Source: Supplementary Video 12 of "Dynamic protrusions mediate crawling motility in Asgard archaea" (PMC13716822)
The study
The authors set up oxygen-free live-cell microscopy of two cultivated Asgard archaea, film the shape and behaviour of cells attached to glass, and test what compounds that target eukaryotic actin do to them. Asgard archaea encode their own actin homologue.

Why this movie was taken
It is part of a dose series with Swinholide A, a toxin that sequesters actin dimers and severs actin filaments in eukaryotes. The cells are Candidatus Margulisarchaeum peptidophilum HC1, grown in co-culture with the archaeon Methanocalculus sp. MC2. Known shape: a central cell body with protrusions extending from it. Four panels, left to right: DMSO (solvent control), then 5, 50 and 500 ng/mL Swinholide A; each shows a different field. Phase contrast, no fluorescent marker. 5 s per frame; the printed clock runs from 00:00 to 09:55 min. Scale bars 5 µm. The paper does not say what the round, bright-ringed objects are.

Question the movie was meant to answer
Does Swinholide A change the shape, protrusions or movement of these cells, and at which concentration?

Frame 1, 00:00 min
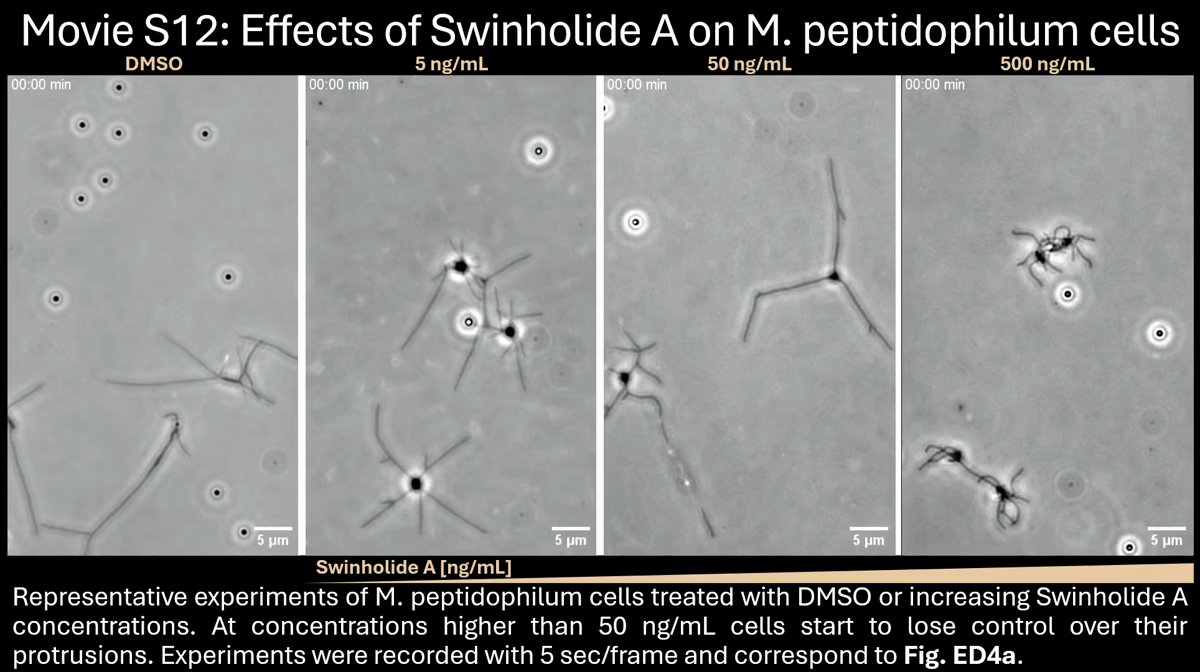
Each *M. peptidophilum* cell consists of a central body that sends thin, membrane-bound protrusions several micrometres across the glass. In a related Asgard archaeon, cryo-tomography found filaments of the actin homologue running through the cell body and protrusions, so a similar scaffold probably stiffens these arms. Attachment to the glass could also hold them straight. Swinholide A tests the scaffold: if the toxin binds Asgard actin as it binds eukaryotic actin, severing and dimer sequestration should leave the arms less supported or harder to remodel.

The cells already differ between doses. In DMSO they extend long, mostly straight arms, some sharply bent or branched, from slender junctions with little visible body. At 5 ng/mL, compact, dense bodies radiate fairly straight arms, some with short side branches. At 50 ng/mL, one cell keeps three long arms, while its neighbour has a wavy, uneven process. At 500 ng/mL, short, curled protrusions crowd around the bodies, as expected if internal support has failed.

Exposure probably began before filming, but with no pre-treatment frame and few cells per field, cell-to-cell variation remains possible. Phase contrast shows dense material, not actin itself. The round objects may be the partner *Methanocalculus*, but nothing here identifies them.

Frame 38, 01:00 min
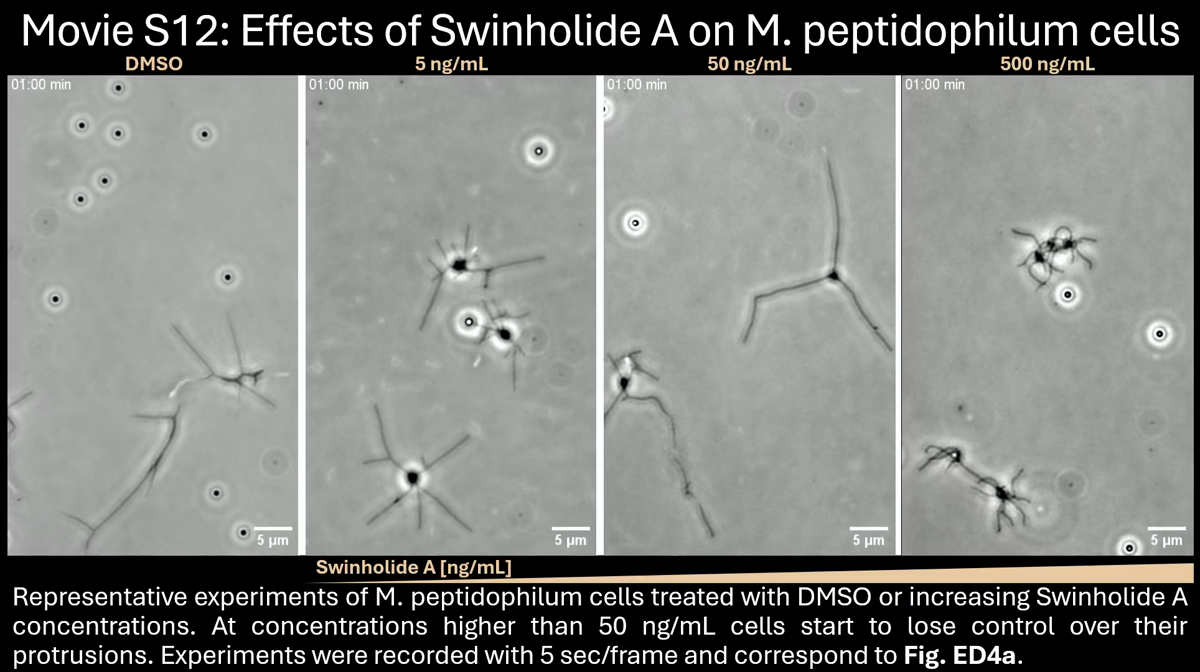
Without the toxin, *M. peptidophilum* rebuilds its protrusions within a minute. In DMSO, one cell's long straight arm buckles after about 30 s and shortens to a bent process beside its neighbour, while another long arm at the field edge disappears from the glass. The lower cell gains a side branch. Loss of adhesion followed by retraction, perhaps with scaffold disassembly, would fit. A wavy arm alone is therefore not a sign of toxin, which weakens my earlier reading of the 50 ng/mL cell.

At 5 ng/mL, two cells part: the process between them thickens into a knot and lets go within about 25 s. The upper cell's kinked arm then swings out straight, suggesting it had been under tension.

At 50 ng/mL, the three-armed cell barely changes, but its neighbour's long process shifts its bends and its shorter arms fold toward the body. At 500 ng/mL, short arms bend, curl and swing from one 5 s frame to the next, yet they keep sweeping the same space around still bodies. Motion is clearly present; what is missing is lasting extension or retraction, consistent with impaired remodelling or poor grip.

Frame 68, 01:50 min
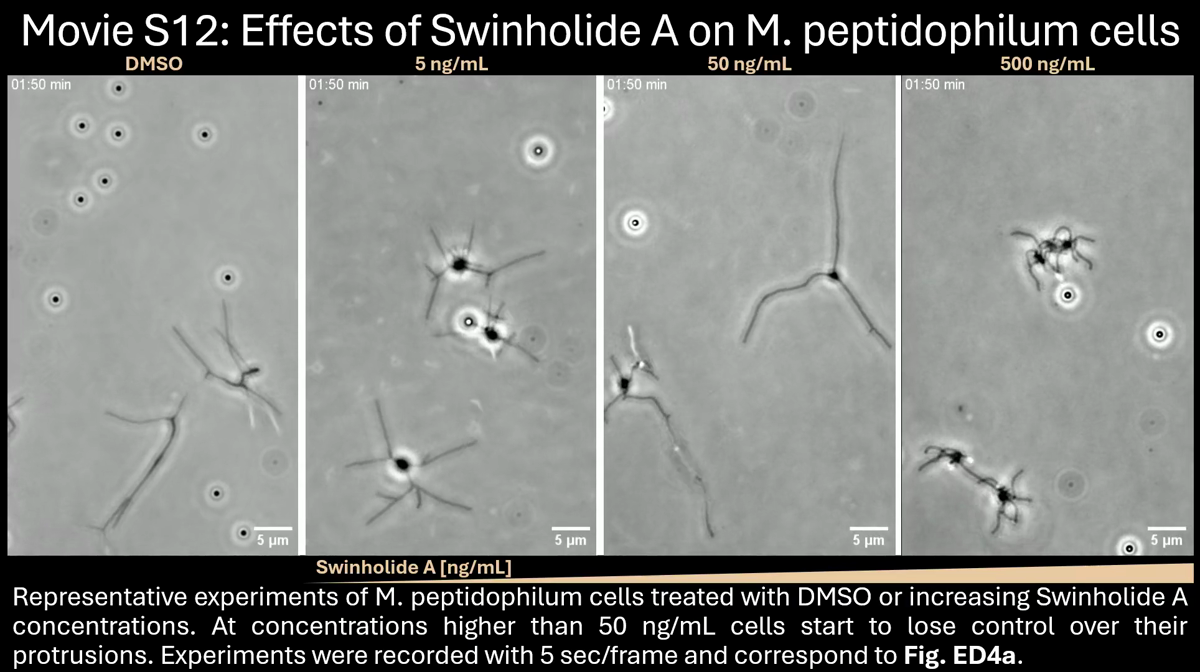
At 5 ng/mL, *M. peptidophilum* can still move its body along its own arms. The lower cell's body shifts about 2 µm toward its upper-left arm while most arm tips stay in place. A side branch on that arm now meets the body, and the lower arms trail from a common stalk. Body movement can therefore convert separate arms into branches; anchored tips and uneven tension could drive this, with or without actin. The middle cell also shifts, and its downward arm swings sideways.

In DMSO, the bent process linking the two cells withdraws, while the lower cell's side branch lengthens by roughly 3–4 µm, so growth and withdrawal coexist.

At 50 ng/mL, the three-armed cell's kinked arm relaxes into a smooth curve. Its neighbour waves a process that looks bright, probably because it has lifted off the glass. This cell moves but places its arms less stably. At 500 ng/mL, the arms are far from still: they rearrange every few seconds, and a lifted arm from the upper pair swings out toward the nearby round object at 01:05 and 01:30 without settling on the glass. The bodies do not move, so motion persists while stable placement seems to fail.

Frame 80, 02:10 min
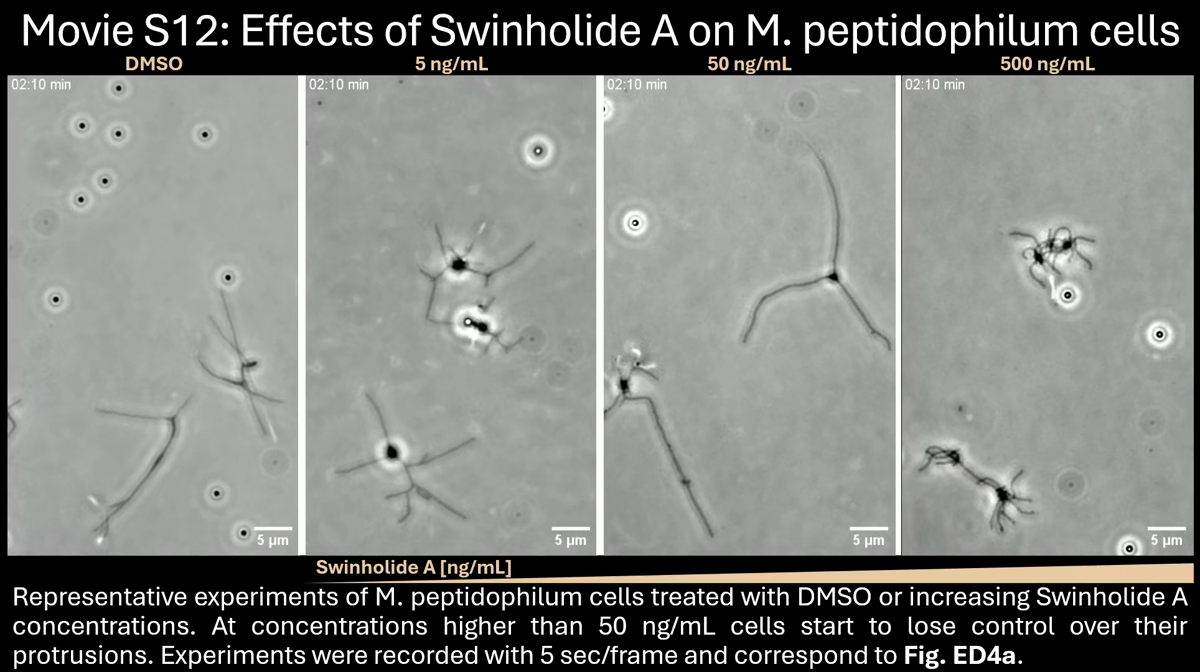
At 50 ng/mL, *M. peptidophilum* can still straighten a slack protrusion: the neighbour cell's long, wavy arm, partly lifted at first, settles into a nearly straight line by 02:00 and stays so, with its tip almost fixed. Tension between body and anchored tip, re-adhesion, or internal stiffening could do this, so its earlier waviness was no lasting loss of support. Its short arms still flail off the glass, and the three-armed cell's upper arm bows sideways.

At 5 ng/mL, the lower cell's body advances about another 2 µm along its upper-left arm, leaving the old junction behind on a stalk while one trailing arm folds. The middle body shifts toward the round object, and its thin arm swings up to meet the upper cell's arm; touching or fusion cannot be told apart.

In DMSO, the upper cell repositions and bends its arms. At 500 ng/mL, arms curl into loops, and one thin arm reaches the rim of the nearby round object at 02:00 but is lifted off again by 02:10. These cells can thus still reach a few micrometres; the reach does not hold.

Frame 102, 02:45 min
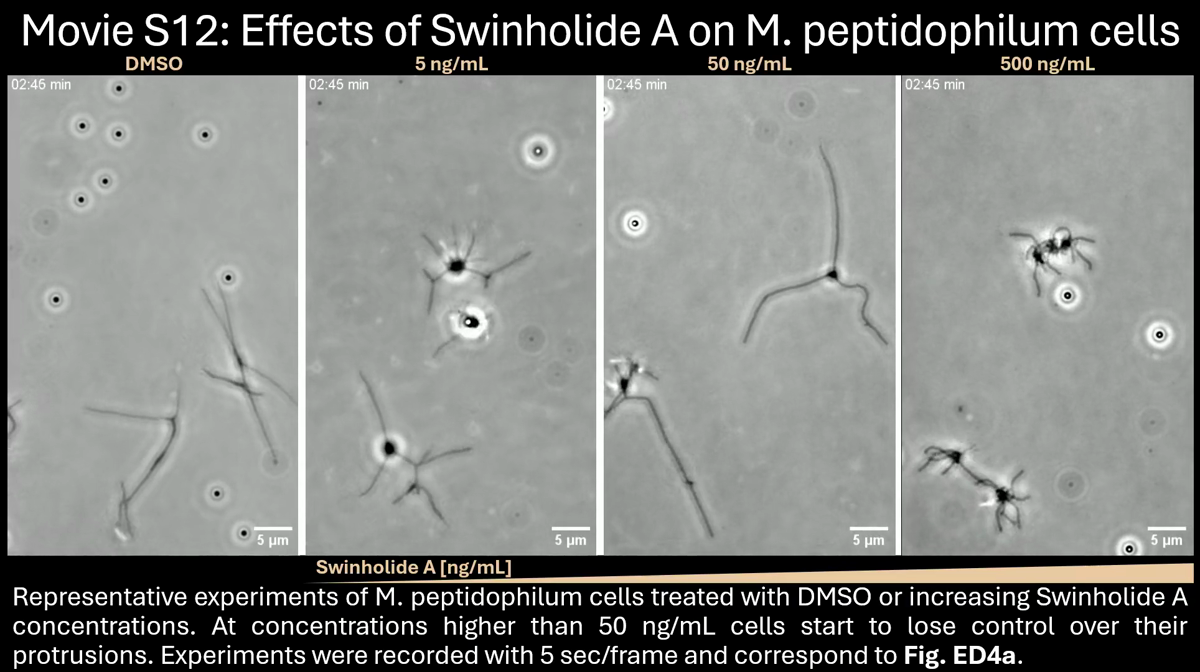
At 50 ng/mL, one arm of the three-armed *M. peptidophilum* cell goes slack: between 02:25 and 02:35 its lower-right arm buckles into an S while the body stays put. The slack could come from a distal anchor at or beyond the field edge letting go, or from weakened internal support. Because the upper arm straightens meanwhile, any failure is local, and a DMSO arm buckled earlier too, so this alone does not show a toxin effect.

At 5 ng/mL, the contact between the upper and middle cells parts within about 10 s, which favours touching over stable fusion. The middle cell gathers most of its arms around itself and the round object, leaving one trailing. The lower cell's left arm releases its hold and sweeps beneath the body, ending bent, while its trailing branches draw together.

In DMSO, the upper cell straightens its arms into a cross, and the lower cell's distal fork closes. At 500 ng/mL, one arm of the upper pair swings out roughly 5–6 µm beside the round object at 02:30, is lifted at 02:35 and has left that place by 02:40. It reaches but finds no lasting hold, and the bodies do not follow.

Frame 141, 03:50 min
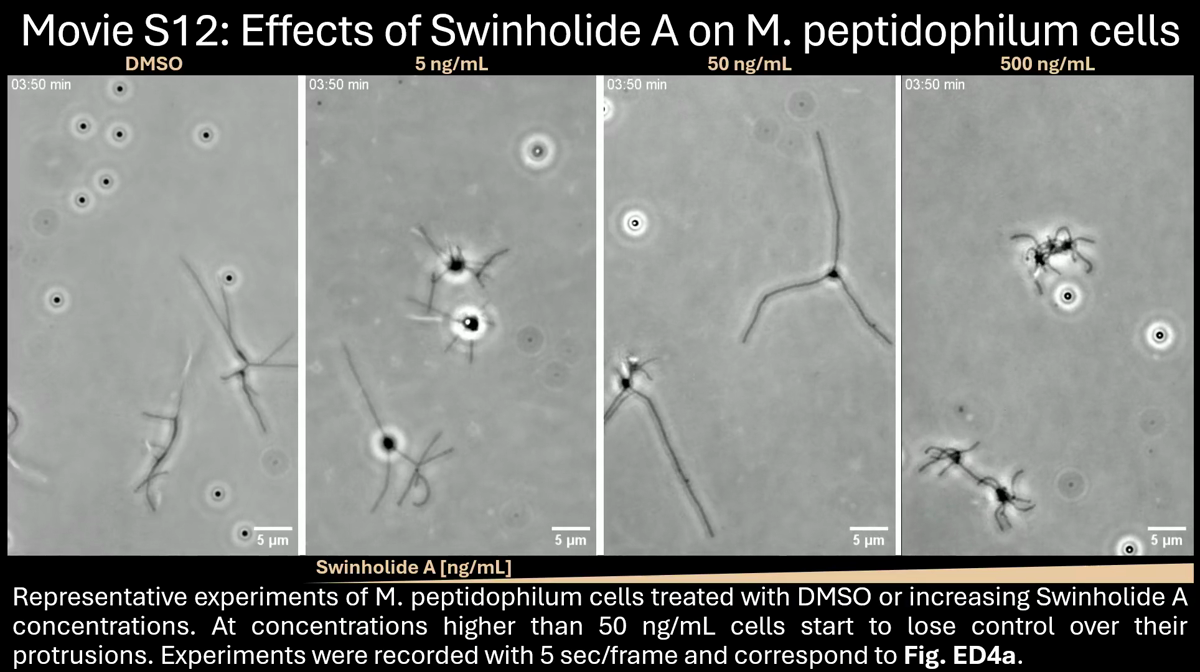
At 50 ng/mL, *M. peptidophilum* recovers from the buckling: the three-armed cell's lower-right arm pays out its S-bend from about 03:05 and is nearly straight by 03:50. The upper arm's distal end also hooks over by 03:15, then straightens by 03:40. Elastic recovery of an internal scaffold would fit, but renewed adhesion and tension could do the same.

At 5 ng/mL, the lower cell's upper-left arm lengthens by nearly 4 µm, from about 10.5 to 14 µm, while its body moves less than 1 µm, so outward extension still works, perhaps by filament assembly. Its left arm reaches outward, then sweeps beneath the body, and the middle cell spreads its gathered arms again.

In DMSO, the lower cell's long left arm shortens to a stub and the upper cell redirects its arms. At 500 ng/mL, arms bend and swing near the bodies, so the contrast in lasting extension is now clearest at this dose.

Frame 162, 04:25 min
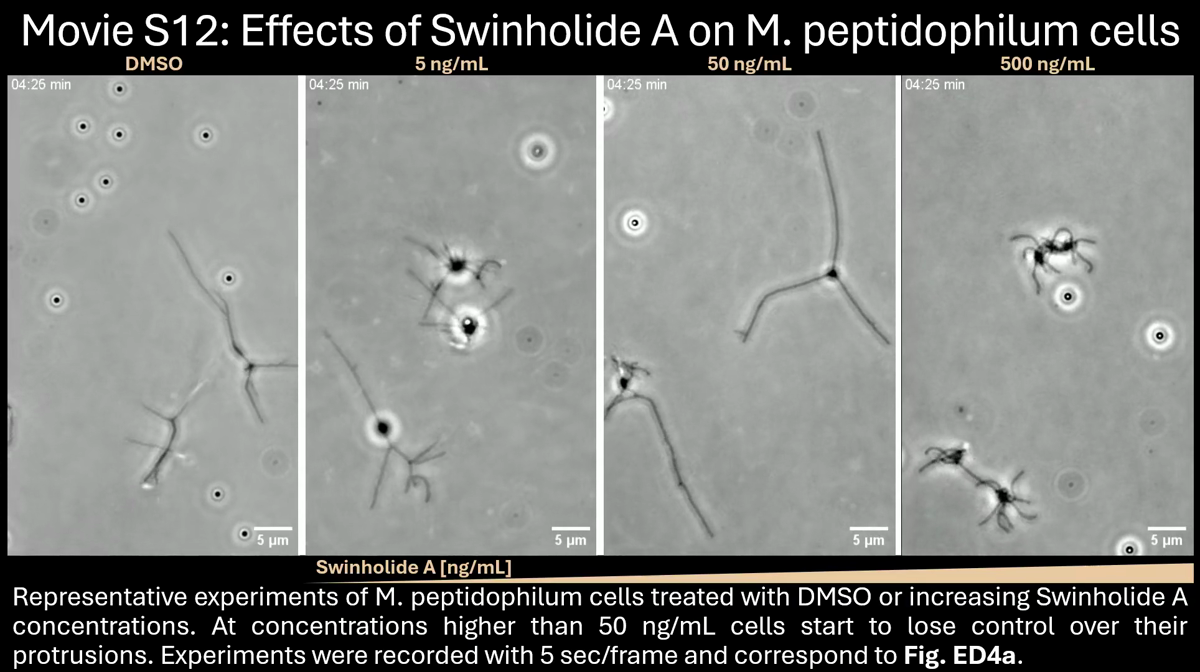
At 5 ng/mL, *M. peptidophilum* completes a crawl-like step. From about 04:05 the lower cell's upper-left arm reaches 2–3 µm farther, and by 04:20–04:25 its body has followed about 2 µm, leaving a trailing arm's base behind on a lengthening stalk. The arm probably extends, grips the glass and then pulls or guides the body forward. Actin assembly could drive the extension, but membrane flow or sliding of existing material would look alike.

In DMSO, the upper cell's long arm gains nearly 4 µm along a steady heading, so directed extension occurs in both conditions. The fork it makes with a shorter arm also moves 4–5 µm outward between 04:05 and 04:25, so the shorter arm becomes its side branch. Two arms zipping together would do this, as would a shared tube drawn out from the body.

At 50 ng/mL, the three-armed cell stays nearly still. Its neighbour's short arms reach upward, then fold back over the body by 04:20, while the long arm becomes wavier between a fairly steady body and tip. Tension or stiffness has probably fallen again, so its straightening was not lasting. At 500 ng/mL, arms bend and rearrange close to the bodies without clear outreach, supporting impaired directed extension more than a loss of motion.

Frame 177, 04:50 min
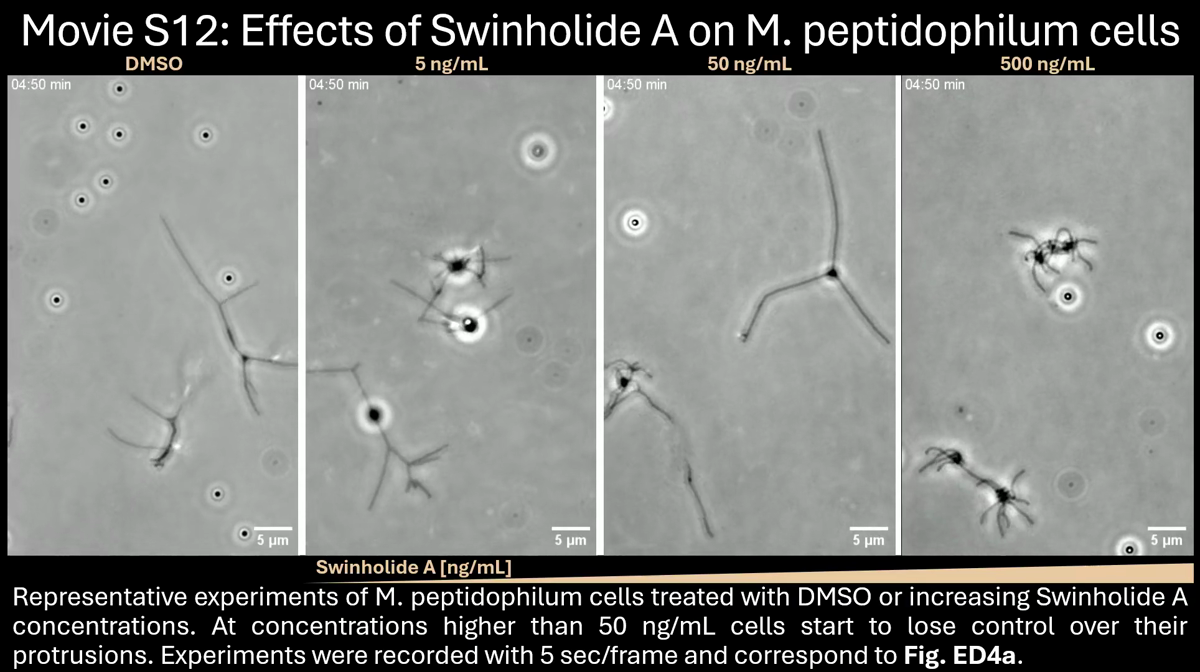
At 5 ng/mL, *M. peptidophilum* seems to use a mid-arm anchor to move forward. A short spur on the lower cell's upper-left arm stays fixed while the body advances roughly 2 µm toward it, and from about 04:40 the arm beyond it swings sideways into a sharp bend. The spur is probably gripping the glass. Losing the tip's hold frees the distal half, so traction need not come from the tip as I suggested earlier.

In DMSO, the upper cell's side branch, formerly the shorter arm of its fork, leaves the line of the long arm and swings outward by 04:40. Arms that come together can therefore separate again, and some of its length had probably lain alongside the long arm. The lower cell's left arm reaches out as its lower end folds up.

At 50 ng/mL, the neighbour's long arm turns fainter between a bend and a dense knot by 04:45–04:50, its tip nearly fixed. Lift-off, stretching or uneven redistribution of contents could explain this. The three-armed cell barely changes. At 500 ng/mL, arms fan and flex near the bodies, still without clear outreach.

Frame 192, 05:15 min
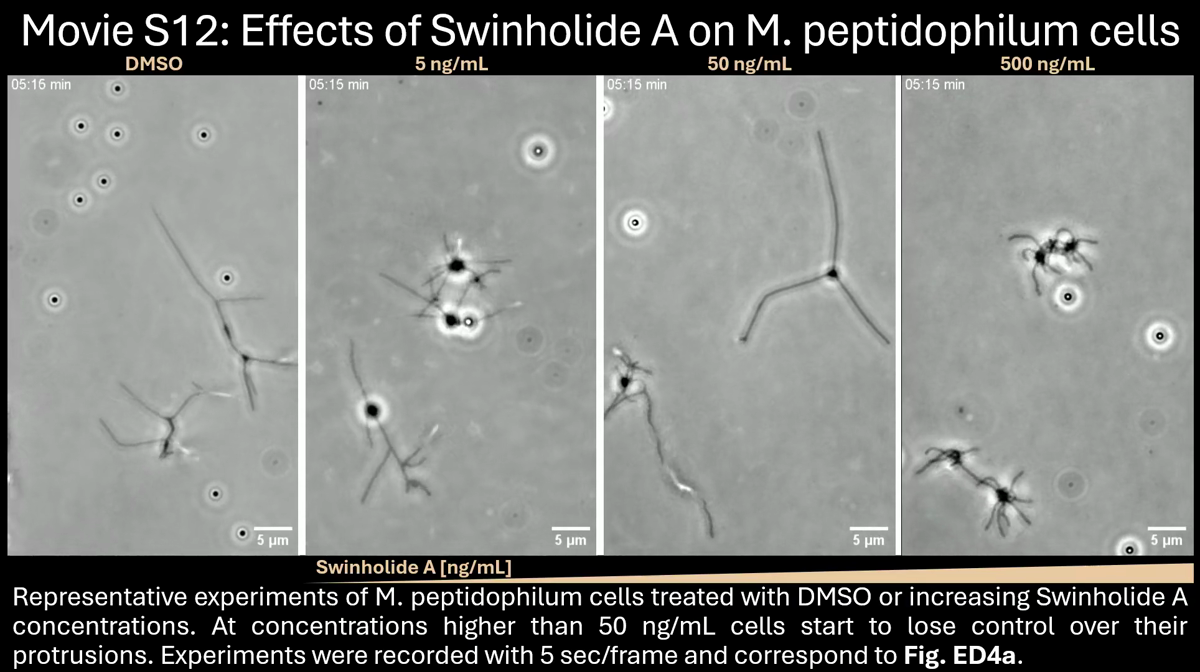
At 5 ng/mL, *M. peptidophilum* replaces its leading arm. The lower cell's bent outer arm folds back past the spur by 04:55 and lies along the body, its end showing behind it by 05:00. Meanwhile the spur lengthens from about 1 µm at 04:50 to roughly 2 µm at 04:55, and a straight arm of 4–5 µm stands in its place at 05:00. The anchored spur has thus become the new front, by rapid extension or by laying down length that stood off the glass. The middle cell's body slides 2–3 µm off the stationary round object, so that contact was not permanent.

At 50 ng/mL, the neighbour fails to keep a long arm down. Its faint stretch is dark and wavy again by 04:55, the outer half turns bright by 05:05, and most has darkened by 05:15, while the tip hardly moves. So rapid a reversal favours lift-off over stretching or redistributed contents. A slack, weakly supported arm held at both ends would do this, but poor adhesion alone could too. The three-armed cell stays still.

In DMSO, the lower cell swings a partly lifted arm outward, so brief lift-off is also normal. At 500 ng/mL, a lifted arm swings out toward the round object at 04:55 and 05:05 but does not settle.

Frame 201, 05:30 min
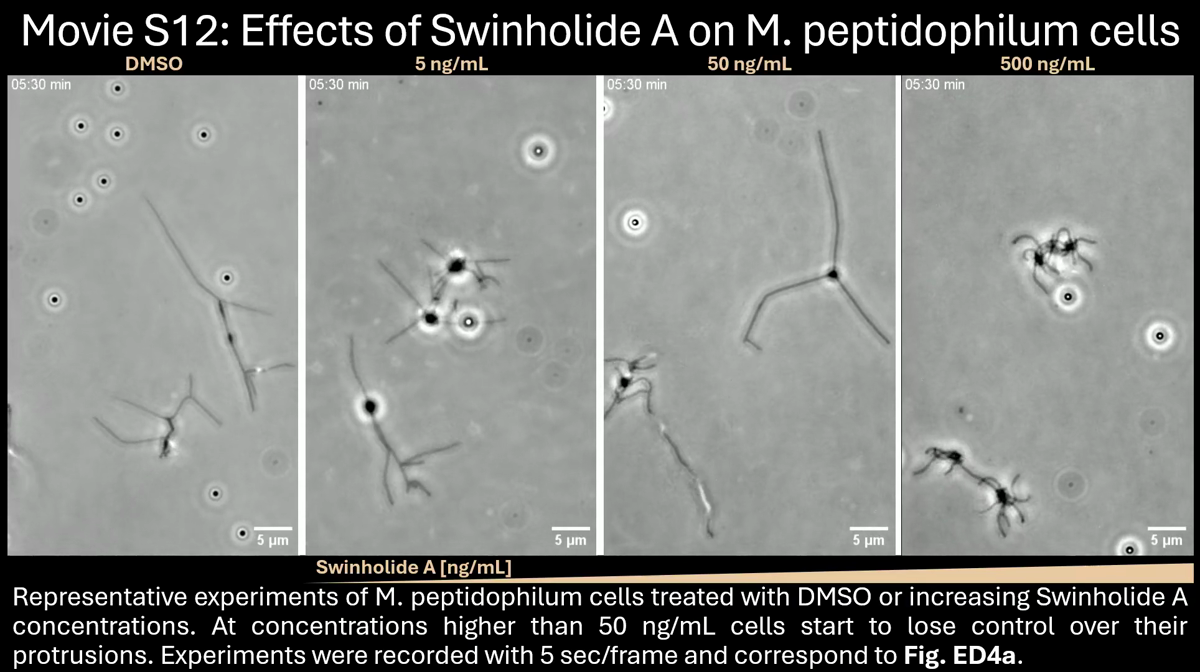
Without the toxin, *M. peptidophilum* also lets its body follow an extending arm, so the crawl-like movement seen at 5 ng/mL is probably normal. In DMSO, the upper cell's long arm reaches about 2 µm farther while two dense parts of the cell shift a similar distance toward it. The right arm, formerly joined at the lower dense part, now branches from a thin stalk behind it. Arm extension plus grip could pull the contents forward, but membrane or cytoplasmic flow would look similar.

At 5 ng/mL, the middle cell's body moves nearly 3 µm farther from the round object toward its upper-left arm. The opposite arm's tip starts to follow only after 05:20, as if its hold gave way.

At 50 ng/mL, the neighbour's outer arm blurs at 05:25 and is partly dark and straighter by 05:30, again fitting unstable attachment. The three-armed cell's left tip hooks. At 500 ng/mL, arms still only flex.

